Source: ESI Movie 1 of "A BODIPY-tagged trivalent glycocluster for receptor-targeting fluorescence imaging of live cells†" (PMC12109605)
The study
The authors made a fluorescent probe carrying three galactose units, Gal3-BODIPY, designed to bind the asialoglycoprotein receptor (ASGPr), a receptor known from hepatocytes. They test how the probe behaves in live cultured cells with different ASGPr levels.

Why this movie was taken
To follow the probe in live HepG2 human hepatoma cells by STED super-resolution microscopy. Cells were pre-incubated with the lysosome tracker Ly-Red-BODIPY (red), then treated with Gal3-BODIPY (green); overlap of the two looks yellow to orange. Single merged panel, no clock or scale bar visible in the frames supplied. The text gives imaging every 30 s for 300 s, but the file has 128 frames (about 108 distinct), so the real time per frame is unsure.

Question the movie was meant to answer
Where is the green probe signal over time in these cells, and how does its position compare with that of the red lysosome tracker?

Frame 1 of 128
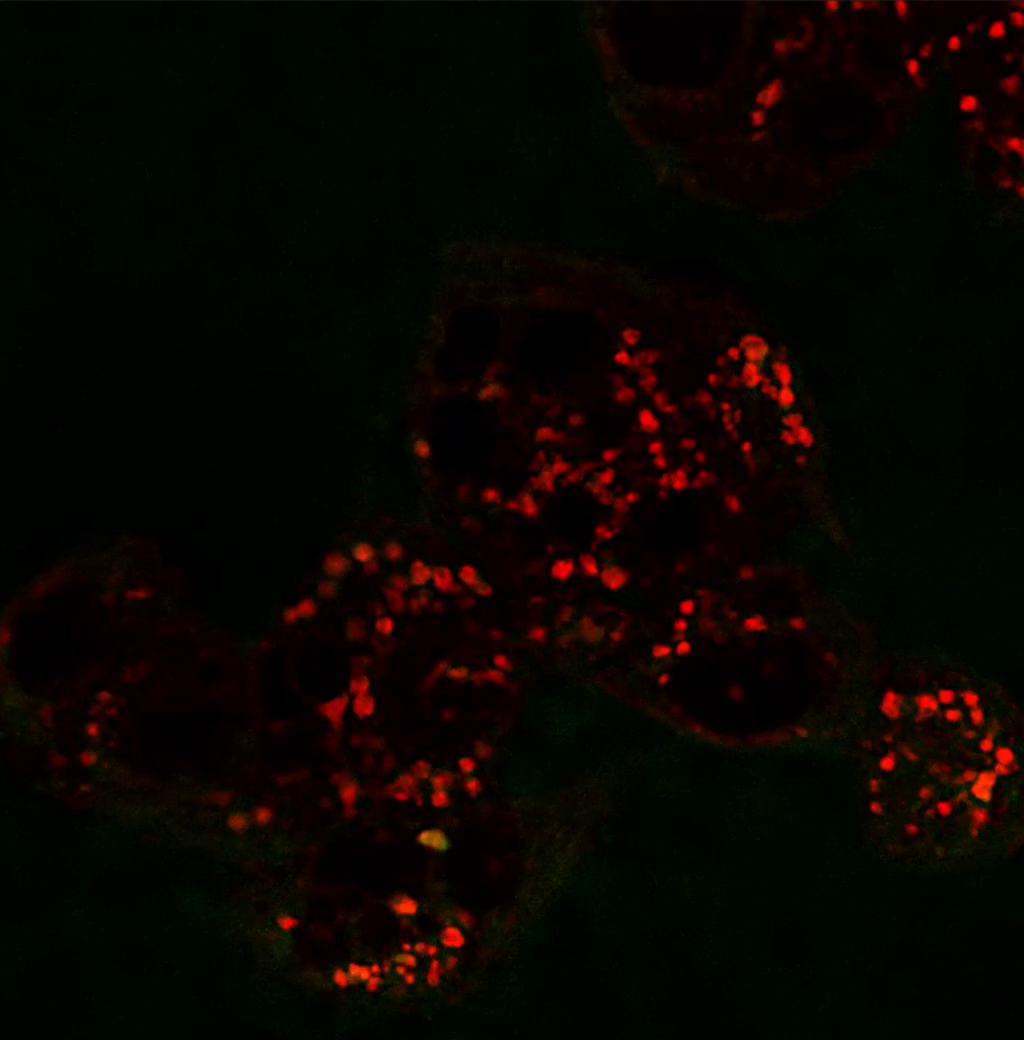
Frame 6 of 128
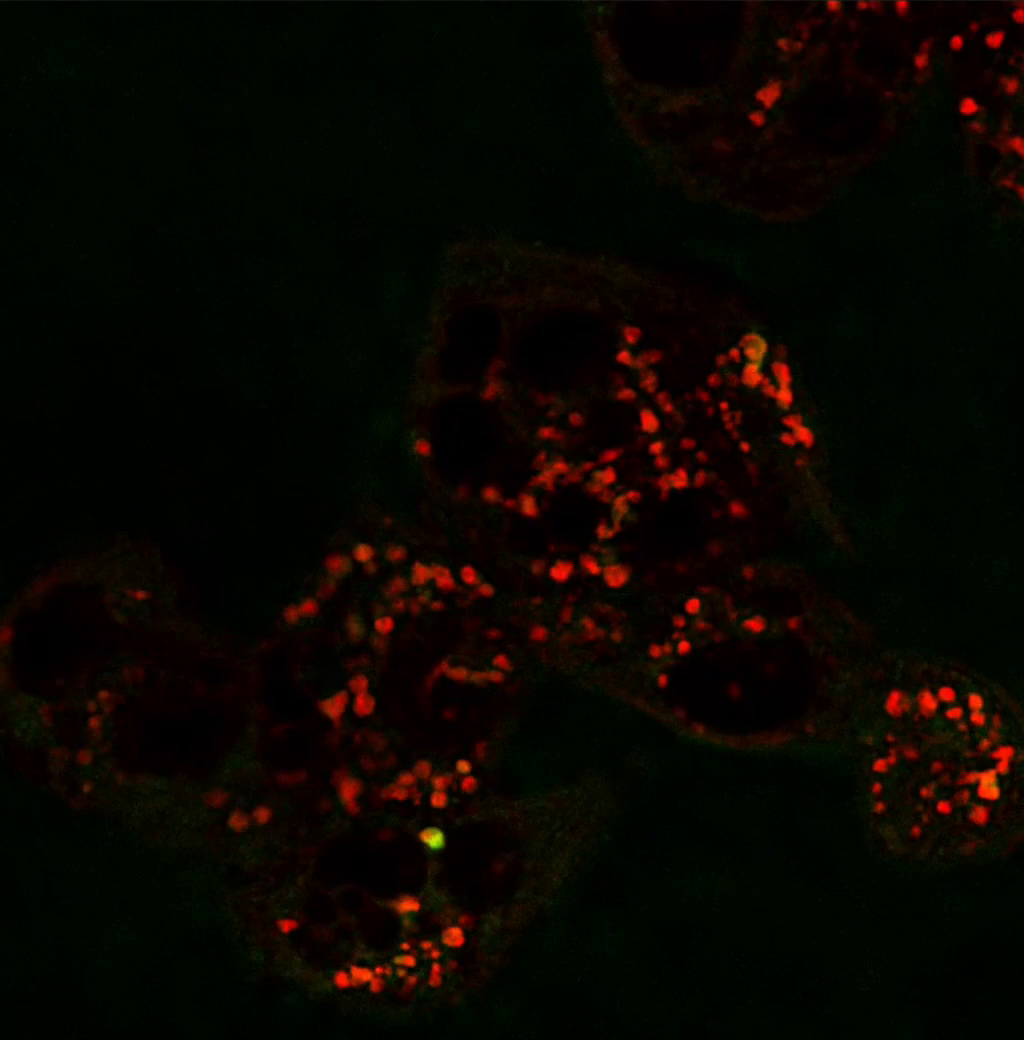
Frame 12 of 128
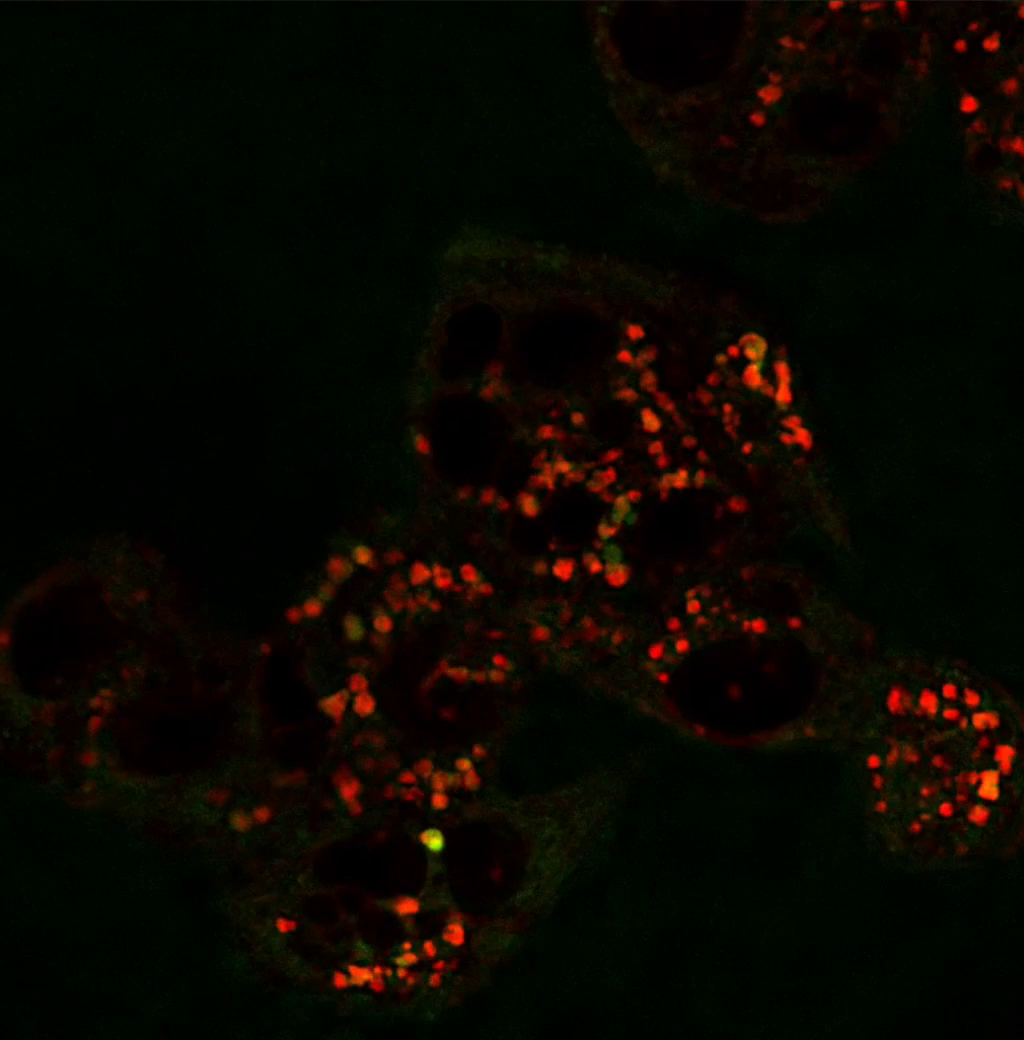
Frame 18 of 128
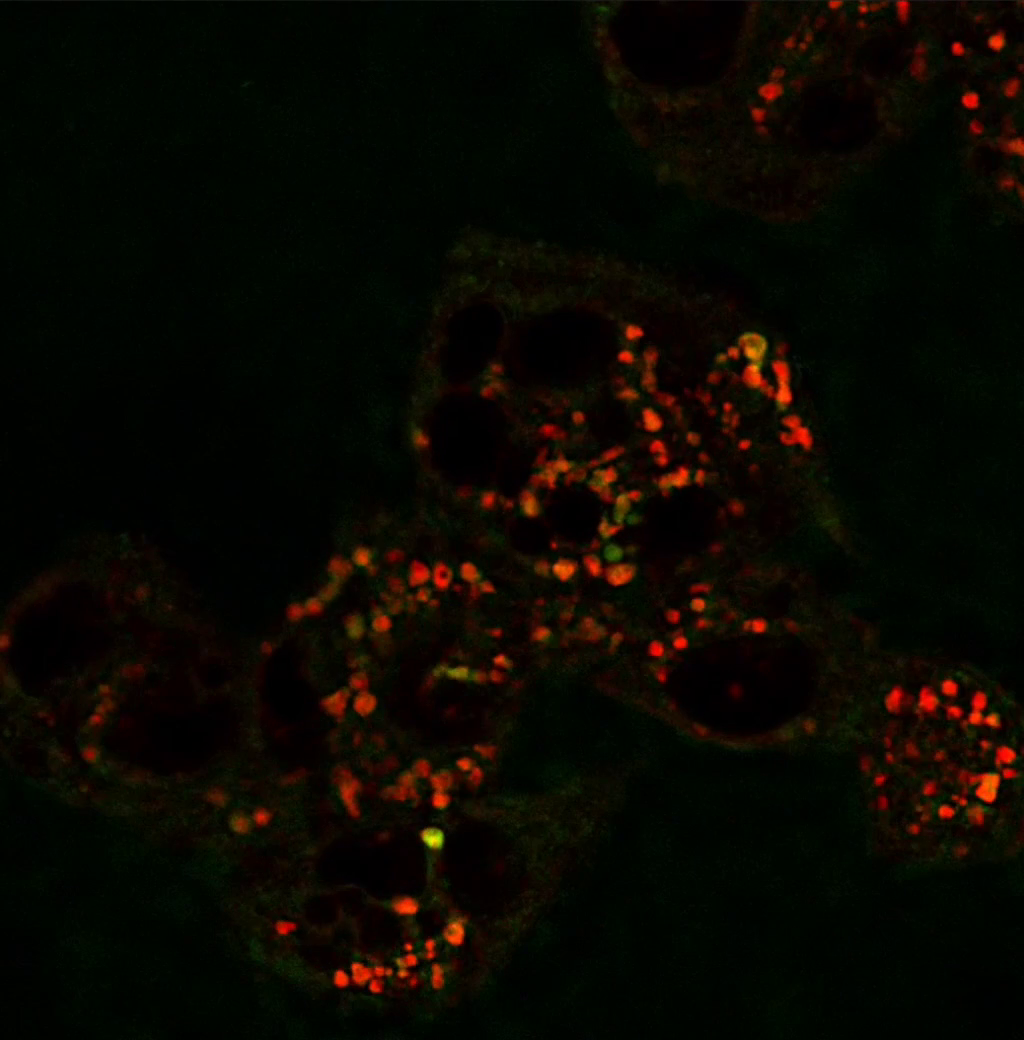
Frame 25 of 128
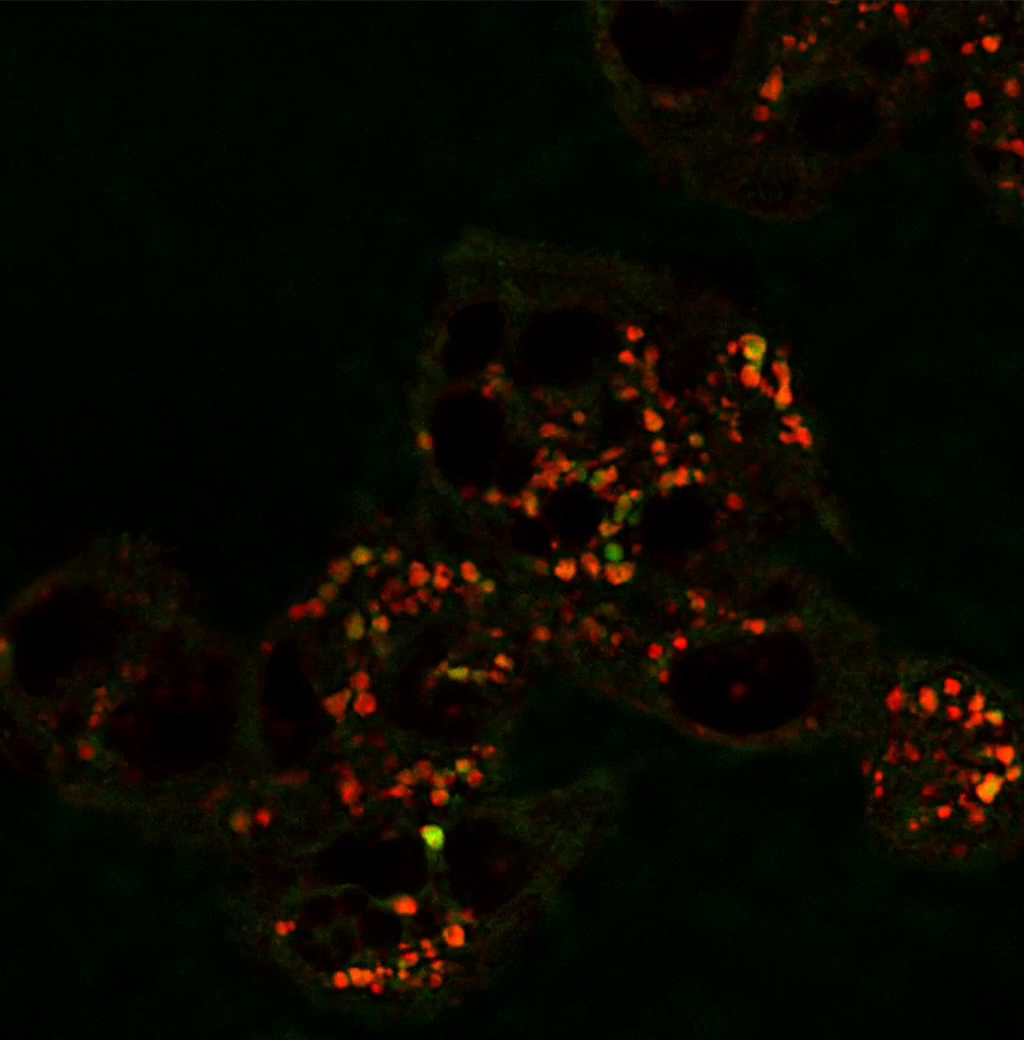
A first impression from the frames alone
Some mixed signal could be tracker converted by light rather than delivered probe. Seen: puncta that begin almost pure tracker become mixed under repeated scanning while tracker falls modestly. The probable nucleolar spot, which endosomes cannot reach, turns mixed too. Established: some red BODIPY-type lysosome dyes can photoconvert to a shorter-wavelength emitting form under illumination. Bleed-through was weighed in the notes, but it is constant and was excluded from frame 1; photoconversion accumulates and is not excluded that way. Against it as the whole story: probe-dominated bodies with little tracker also brighten, the tracker-rich rightmost cell gains little, and HeLa cells gain less. Whether Ly-Red-BODIPY converts is unknown, so this is inference.

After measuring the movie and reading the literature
Mixed colour is mostly probe, not converted tracker
Red-labelled lysosomes turn yellow mainly because green probe arrives: in 78 of the 101 spots that turned greener early, the red had not measurably fallen, and the paper's control with the same red dye but a sugar-free probe stays red.

The decisive test, a tracker-only series at the same light dose, does not exist, so this verdict rests on timing and on a near-equivalent control.

The first reader asked whether red lysosome tracker changed by repeated scanning could be mistaken for green galactose probe. The worry is legitimate: far-red dyes photoblue in STED (PMC11543600), LysoTracker Red is cited as doing so (PMC8246296), and this tracker carries two furan-vinyl arms, a motif used to make coumarins change colour (PMC10107923).

The file contains 21 real scans, probably 30 s apart. I followed 111 of 205 red puncta. Green rose by about 42 levels over the first eight intervals with no net red loss; afterwards red fell by 38 and green rose by only 8. Of 101 early gainers, 78 lost under 5% of their red and 13 lost over 10%. Conversion should cost tracker as it proceeds, so the order is wrong for a major source. Unsaturated puncta and HeLa puncta show the same order, HeLa less cleanly.

Some measurements cut the other way. Late on, 36 of 79 puncta that lost over 10% red still gained green. A synthetic test showed that my correlation between green gain and red loss would miss a yield of 0.1, and probably 0.3, so a small contribution is untested rather than excluded. Focus change may have masked some early red loss.

The supplement gives the strongest evidence. In Fig. S6, cells with the same tracker and the same stated lasers, but galactose-free PEG3-BODIPY, keep red puncta for 300 s, R at most 0.09 in HepG2 and 0.15 in HeLa, against 0.28 to 0.72 with Gal3-BODIPY. That is one field per cell type, laser power is unstated, and R steps up slightly at 210 s.

The single nuclear spot does not behave like gradual conversion: green stayed low, then jumped at frame 103, while red increased. A fold or body entering focus, or probe binding, fits better; that it is a nucleolus is unproven.

Seen: green appears on tracker puncta, mostly before red is lost. Inferred: it is delivered probe. Untested: minor conversion (about 10%), the entry route, and whether late red loss is bleaching, defocus or redistribution. The mixed signal is already in the paper, read as lysosomal delivery, and nothing biological is new here. A tracker-only series would still be worth adding, since the described photostability tests cover only the green probes.

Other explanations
A. Ly-Red-BODIPY photoconversion, major source: about 2%; any small contribution: about 10%. For: bis(furyl-vinyl) BODIPY; furan is a designed photooxidation trigger in styryl-coumarins; photoblueing occurs in STED; 36 of 79 late red-losers gained green. Against: S6, timing, weak scaling with red. Inference: reaching 500-550 nm probably needs both arms altered, predicting a lag; green starts fastest in the first scans.
B. Constant bleed-through: under 3%. Against: low starting green, red does not rise in proportion; plotted absorption is near zero at about 530 nm, 488 nm is not plotted.
C. Video colour crosstalk: not the cause. It lowers green where red is strong by a few levels (HeLa cytoplasm 1.7 vs background 4.5 at scan 0) and could delay faint green in the nuclear spot.
D. Focus or position change: can explain part of the late red loss and perhaps the nuclear spot (lateral drift to 6 px). It might also mask some early red loss, as red of unsaturated puncta rises 13% by scan 8. It cannot explain S6.
E. Nuclear spot as conversion (n=1): about 3%. Red rises as green appears, late and abruptly. A nuclear fold or overlying body entering focus, or probe binding, fits better (inference); a line in that nucleus appears late in both channels and one HeLa nucleus shows such a line.

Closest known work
PMC11543600 (opened, passages; nearest): photoblueing of far-red dyes in confocal and 775 nm STED, up to 20% of molecules after ten frames, with bleaching. Same concern; other dyes, and here most early green came without measured red loss.
PMC8246296 (opened, passages): blue-conversion gives false colocalization; mentions LysoTracker Red red-to-green conversion; asks for single-label controls. Same artefact class; here S6 argues against it.
PMC10107923 (opened, passages): directed photooxidation conversion through furan or pyrrole on styryl-coumarins. Same furan-vinyl motif, different core.
PMC12109605 (source, opened in passages): reports the mixed signal as delivery.
Left as new: nothing biological; only the timing check that favours the paper's reading over photoconversion.

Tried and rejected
Saturation hiding early red loss: unsaturated puncta behave the same. Tracking bias: red+green and red-only agree on timing; red-only weakens the scaling with starting red. Using the negative correlation as proof of no conversion: rejected after the synthetic test. First nuclear-spot measurement slipped to another maximum; replaced. HepG2 versus HeLa gain per unit red was not used, as display scaling may differ. Literature searches returned no paper on Ly-Red-BODIPY or distyryl-BODIPY conversion to green.

